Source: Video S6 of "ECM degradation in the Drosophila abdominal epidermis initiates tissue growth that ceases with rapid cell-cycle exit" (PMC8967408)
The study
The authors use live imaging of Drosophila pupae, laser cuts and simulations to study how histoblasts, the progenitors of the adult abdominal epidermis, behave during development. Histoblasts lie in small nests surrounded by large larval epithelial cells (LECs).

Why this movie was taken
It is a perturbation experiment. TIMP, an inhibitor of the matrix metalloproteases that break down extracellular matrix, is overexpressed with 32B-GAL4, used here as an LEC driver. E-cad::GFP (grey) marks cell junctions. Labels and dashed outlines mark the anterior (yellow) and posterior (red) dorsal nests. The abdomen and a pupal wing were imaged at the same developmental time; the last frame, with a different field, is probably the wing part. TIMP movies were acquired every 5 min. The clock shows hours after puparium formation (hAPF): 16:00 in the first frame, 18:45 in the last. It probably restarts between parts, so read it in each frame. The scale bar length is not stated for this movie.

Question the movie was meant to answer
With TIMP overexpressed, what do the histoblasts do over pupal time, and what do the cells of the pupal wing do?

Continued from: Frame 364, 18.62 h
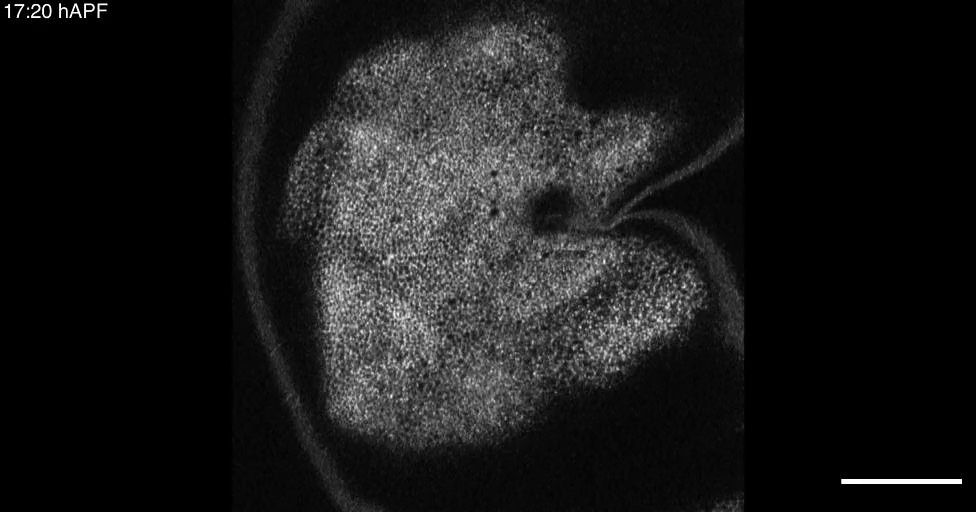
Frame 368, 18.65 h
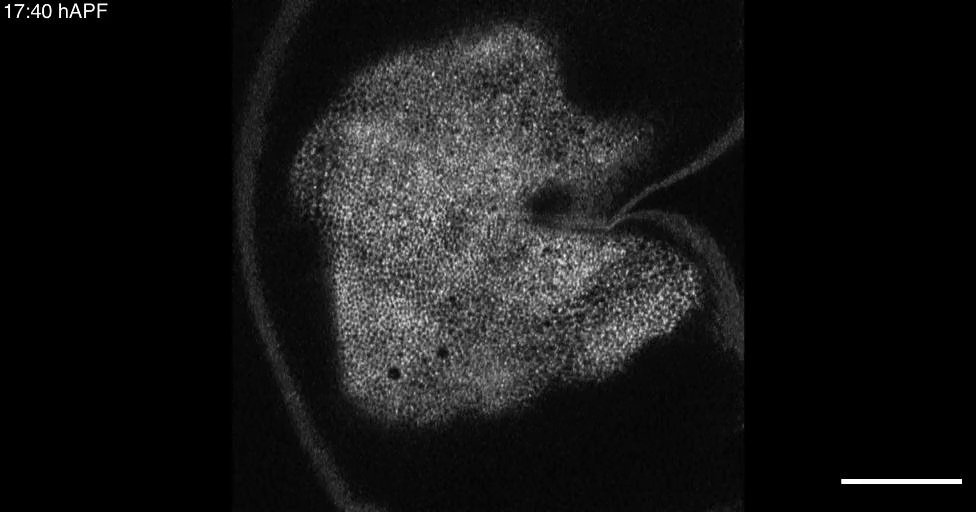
Wing cells round up again after the lull, so division has probably slowed rather than stopped. A rounded cell appears at the lower margin at 17:30 and has a second beside it at 17:35, too far apart to be obvious daughters. Farther inside, another rounds up by 17:35, holds its place to 17:40 and is joined by a neighbour. Their abrupt appearance in clear junctions fits mitotic entry, though I see no division completed.

The pair beside the cleft fades from 17:25 and is nearly gone by 17:40. I called these cells probable sensory precursors because they persisted; that is now less certain, although precursors also divide eventually and loss of focus could hide them.

The distal and lower edges keep receding. Between 17:35 and 17:40 the rounded cell just inside hardly moves while the edge approaches it, which favours curvature or depth over contraction of the whole sheet. Neighbour exchange is still unresolved.

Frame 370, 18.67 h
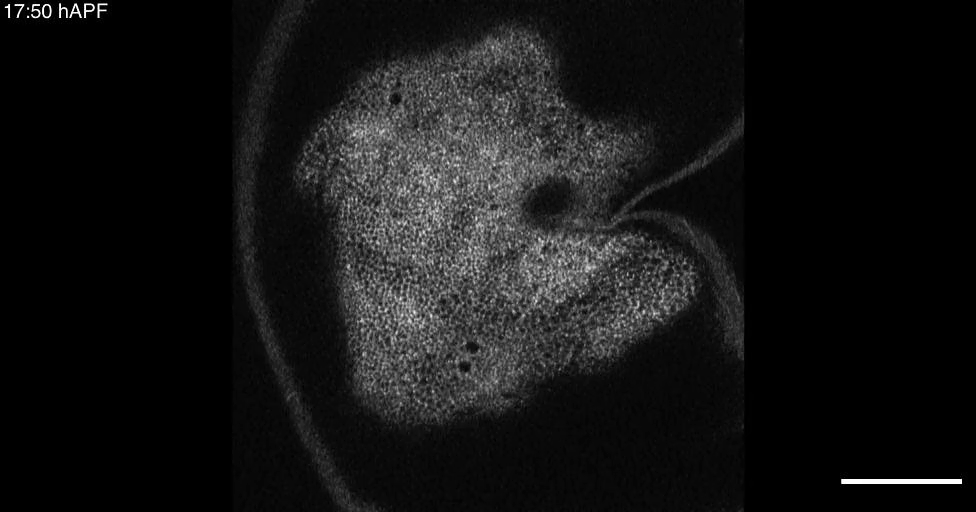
Wing cells keep entering mitosis and appear to finish it quickly, which supports slowed rather than stopped division. The outer of the two rounded cells near the lower margin is gone by 17:45. The inner one holds its place but turns blurred and irregular, then is gone by 17:50, as expected if it divides and its daughters narrow apically, though I cannot pick out the daughters. A small dark profile beside it at 17:45 is larger and sharper by 17:50, plausibly a cell rounding up. Another appears close by, and a third near the upper margin. The new close pair is probably two separate mitoses, since neither sits where the divided cell was.

The pit at the cleft becomes rounder and wider while the distal edge recedes slightly. Hinge contraction would fit, but so would changing curvature or depth. Junctions look crisper by 17:50, probably from focus, yet neighbour exchange still cannot be followed.

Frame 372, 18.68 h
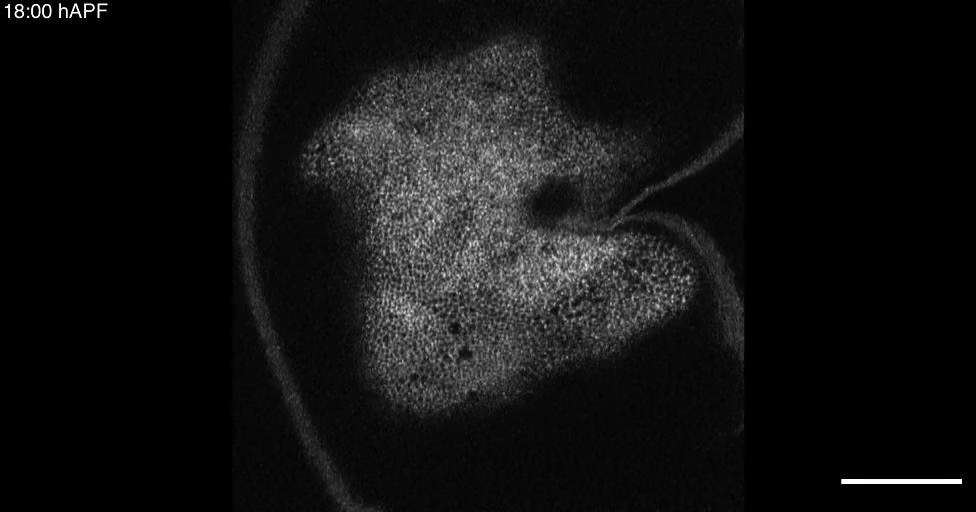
Wing cells probably keep dividing in turn, with one group finishing as another begins. The two rounded cells near the lower margin and the one near the upper margin are gone or only faint by 17:55, so they were short-lived, as mitotic cells should be. Two new profiles emerge faintly near the lower margin at 17:55, between and beside where the earlier pair sat, then hold their positions and sharpen by 18:00. They are probably other cells rounding up, since the tissue does not shift in a way that would carry the old pair there. No daughters can be identified, so division remains an inference.

The distal edge recedes unevenly, mostly after 17:55, deepening the indentation below the upper distal lobe. An E-cad::GFP-rich patch inside the lower edge stays put while the margin approaches it, so the epithelium is more likely curving out of the imaged plane than contracting as a whole. Neighbour exchange is still unresolved.

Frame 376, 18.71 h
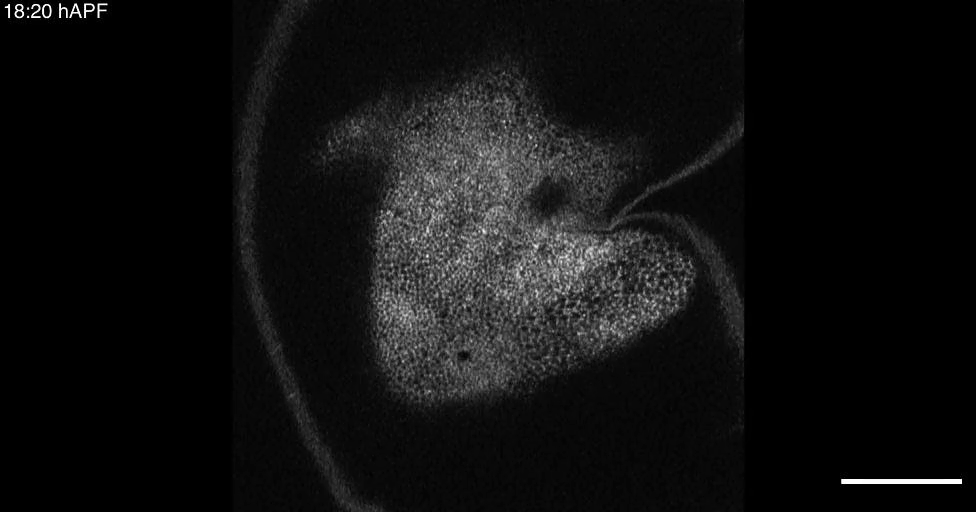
Wing cells probably continue dividing in small, brief groups. Of the two rounded cells near the lower margin, the one nearer the margin is gone by 18:05 and the other by 18:10. Meanwhile, a close pair becomes distinct at the lower distal corner at 18:05, blurs in place by 18:10 and is gone by 18:15. These could be new daughters narrowing apically or two neighbouring mitoses; I cannot identify a parent with confidence. By 18:20 one profile stands almost exactly where the first cell vanished. A neighbour rounding up would explain it, but brief loss of focus is possible, so disappearance alone does not prove division.

The wing surface keeps reshaping. The upper distal lobe thins and fades until barely joined to the main sheet, while the E-cad::GFP-rich patch near the lower distal edge hardly moves. The pit at the cleft now narrows, reversing its earlier widening. That weakens steady hinge contraction as its cause and favours changing curvature or depth. Neighbour exchange remains unresolved.

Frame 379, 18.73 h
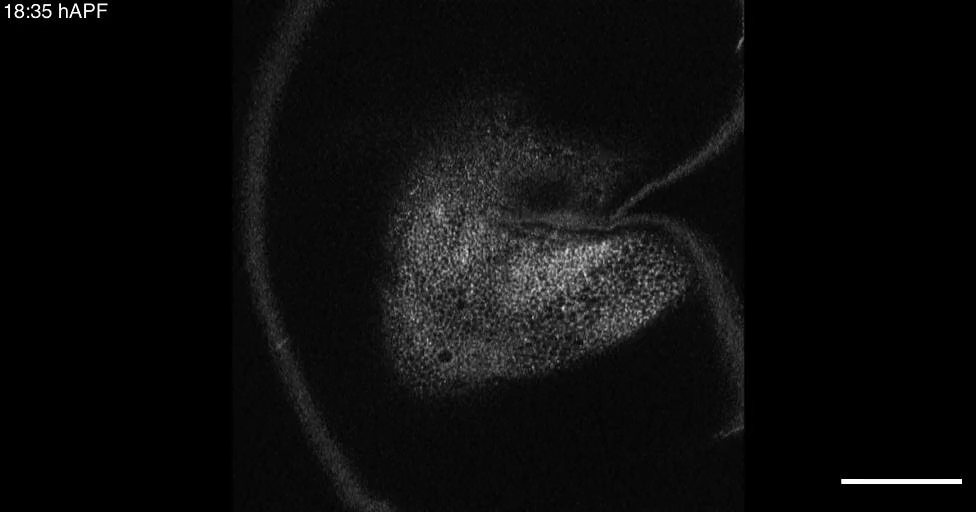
The wing cells probably keep entering mitosis, with a small burst by 18:30, before the surface shifts abruptly. The rounded cell near the lower margin is gone by 18:25, though junctions around it stay clear, so completed division is plausible. Slightly more distal, a close pair appears, enlarges by 18:30 and leaves one rounded profile by 18:35. Two neighbouring mitoses fit this better than separating daughters. Several others round up by 18:30, and most fade within five minutes.

That last loss is weak evidence for division, because the visible sheet changes at the same time. The upper distal lobe fades first. Then, between 18:30 and 18:35, the upper and distal edges recede, the pit blurs and the cleft extends inward as a slit. The envelope's outline, nearly fixed until now, also moves inward, so the pupa has probably shifted in depth. The slit may be an existing fold newly brought into view, and neither wing contraction nor cell flow can be inferred.

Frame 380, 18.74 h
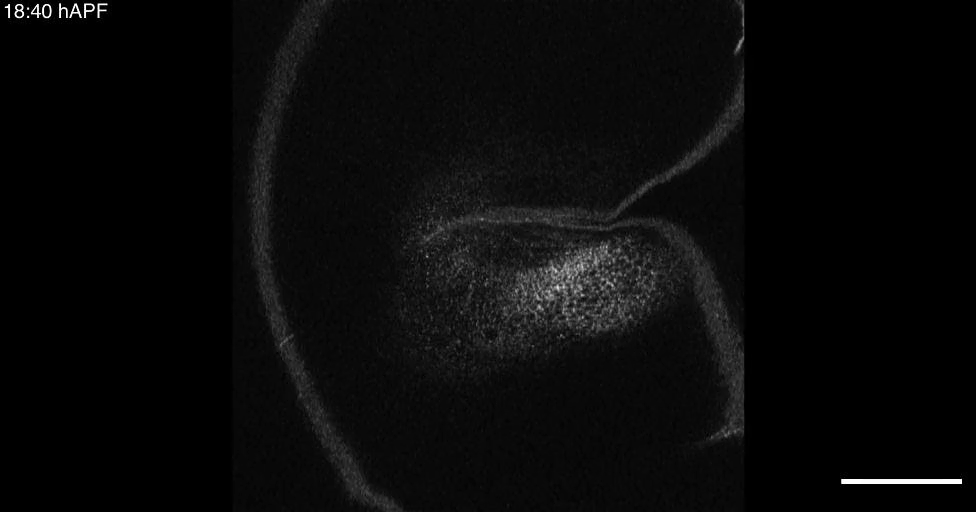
The wing epithelium is mostly leaving the imaged volume, so this interval says little about cell behaviour. By 18:40 hAPF the E-cad::GFP network has almost vanished from the upper lobe and dimmed distally, leaving clear junctions mainly in the patch below the cleft. The envelope's outline also moves farther inward, too broad a change in five minutes for growth or wing contraction. The pupa has probably continued shifting in depth, so a shallower slice now crosses it.

The cleft extends farther inward, now lined by a paired band continuous with the envelope on both sides. This supports an existing surface groove between two bulges, probably lined by cuticle, rather than a new fold or tear.

The rounded cell near the lower margin is gone, but its surroundings have faded too, so I cannot count it as a division. In the remaining patch the cells stay small and tightly packed, with no visible break in the sheet. Neighbour exchange cannot be judged.

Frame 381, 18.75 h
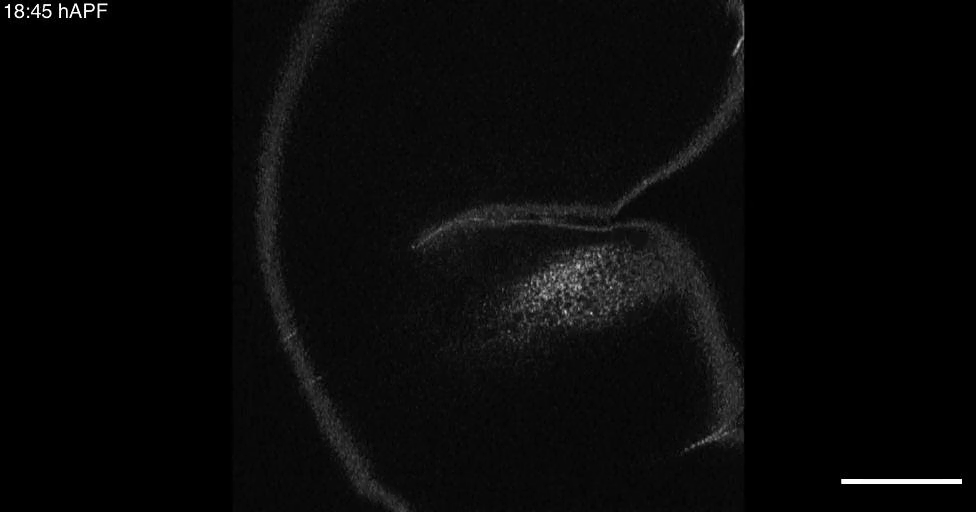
The wing epithelium drops further out of the imaged slice, so these last five minutes show no new cell behaviour. By 18:45 hAPF the distal junctions are gone and E-cad::GFP remains only in a smaller patch below the cleft. The proximal end of that patch now merges with the broadened envelope, as expected if a shallower slice grazes cuticle lying close over the wing. The groove keeps its double lining and ends in a clean tip, with no sign of tearing. I can identify neither rounded cells nor neighbour exchange.

The wing therefore shows probable, unevenly timed divisions from 16:00 until about 18:30, which argues against a general early arrest under TIMP. Its window matters, because it covers the hours in which unperturbed abdominal nests divide, spread and meet, while the TIMP nests neither spread nor showed mitotic rounding. It cannot exclude a delay arising later. A local block on histoblast expansion and division, probably through retained matrix, is the better reading, but it is not proven here.

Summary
The adult abdominal epidermis normally forms when histoblasts divide, spread from their nests and replace LECs, which leave the sheet and die. Matrix beneath the epithelium is thought to restrain this until metalloproteases remove it, and TIMP should prevent that.

Here replacement did not proceed. At 16:00 hAPF the anterior and posterior nests were compact, with tapered points running between LECs. Through 31:00 and 34:50 hAPF neither nest grew, and LECs still separated them without clear extrusion. In the study's unperturbed movie the two nests touch by 18:20, fuse by about 19:20 and fill the field by about 31 hAPF. Histoblasts there round up for mitosis repeatedly between 16:20 and 17:20; I saw none do so in the TIMP nests. The tissue was not static: junctional E-cad::GFP fell in the nests and became granular, a few nearby LECs narrowed, and LECs shortened toward the nests until about 24 hAPF. Rounded bodies gathered near the midline from about 31:35.

The wing, with the clock restarted at 16:00, stayed a continuous epithelium. Short-lived rounded cells, probably mitotic, were numerous from 16:00, sparse around 17:20 and recurred until about 18:30. From 18:35 the wing largely left the imaged volume.

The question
Largely answered. The histoblast nests failed to expand or fuse, clearly seen by comparing 16:00 with 31:00 and 34:50 hAPF and with the unperturbed movie. Their cells probably did not divide either: no mitotic rounding was visible while junctions were sharp, to about 20 hAPF. Later the granular anterior nest is too unclear to exclude rare divisions.

Wing cells probably kept dividing (16:00 to 16:40, 17:50), with a few plausible divisions around 16:30 and 17:05. Flow, neighbour exchange and late shape change could not be separated from depth changes.

The wing covers the same ages at which the nests first failed, so it argues that TIMP did not stop division throughout the animal. It lasts under three hours and TIMP levels there are unknown. Without a matrix label, retained matrix is the likely cause of the block, not a demonstrated one.

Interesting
1. LECs around the nests persist to 34:50 hAPF without clear extrusion; one small LEC between the nests loses its outline and its fate is uncertain. LEC removal may need advancing histoblasts, or TIMP may block it directly. I am confident most persist, not why. Test: stop histoblast expansion without TIMP, then follow LEC caspase activity and extrusion; label matrix in parallel.

2. Histoblasts neither spread nor round up for mitosis, while their E-cad::GFP falls by about a quarter and LEC junctions do not dim. Confinement by matrix may hold back the cell cycle, or a lack of division may itself prevent spreading. Confidence is fairly high for the absence of early mitoses, low for the cause. Test: track nuclei with a cell-cycle reporter, and release the matrix locally with a protease.

3. Rounded bodies gather near the dorsal midline from about 31:35 and later move independently of LEC junctions. They are probably haemocytes beneath the sheet, perhaps carrying debris; drifting debris is possible. A similar cluster appears in the unperturbed movie at 25:50, so retained matrix need not be the trigger. Confidence is moderate that they lie outside the junctional plane, low on identity. Test: image a haemocyte marker with and without TIMP.

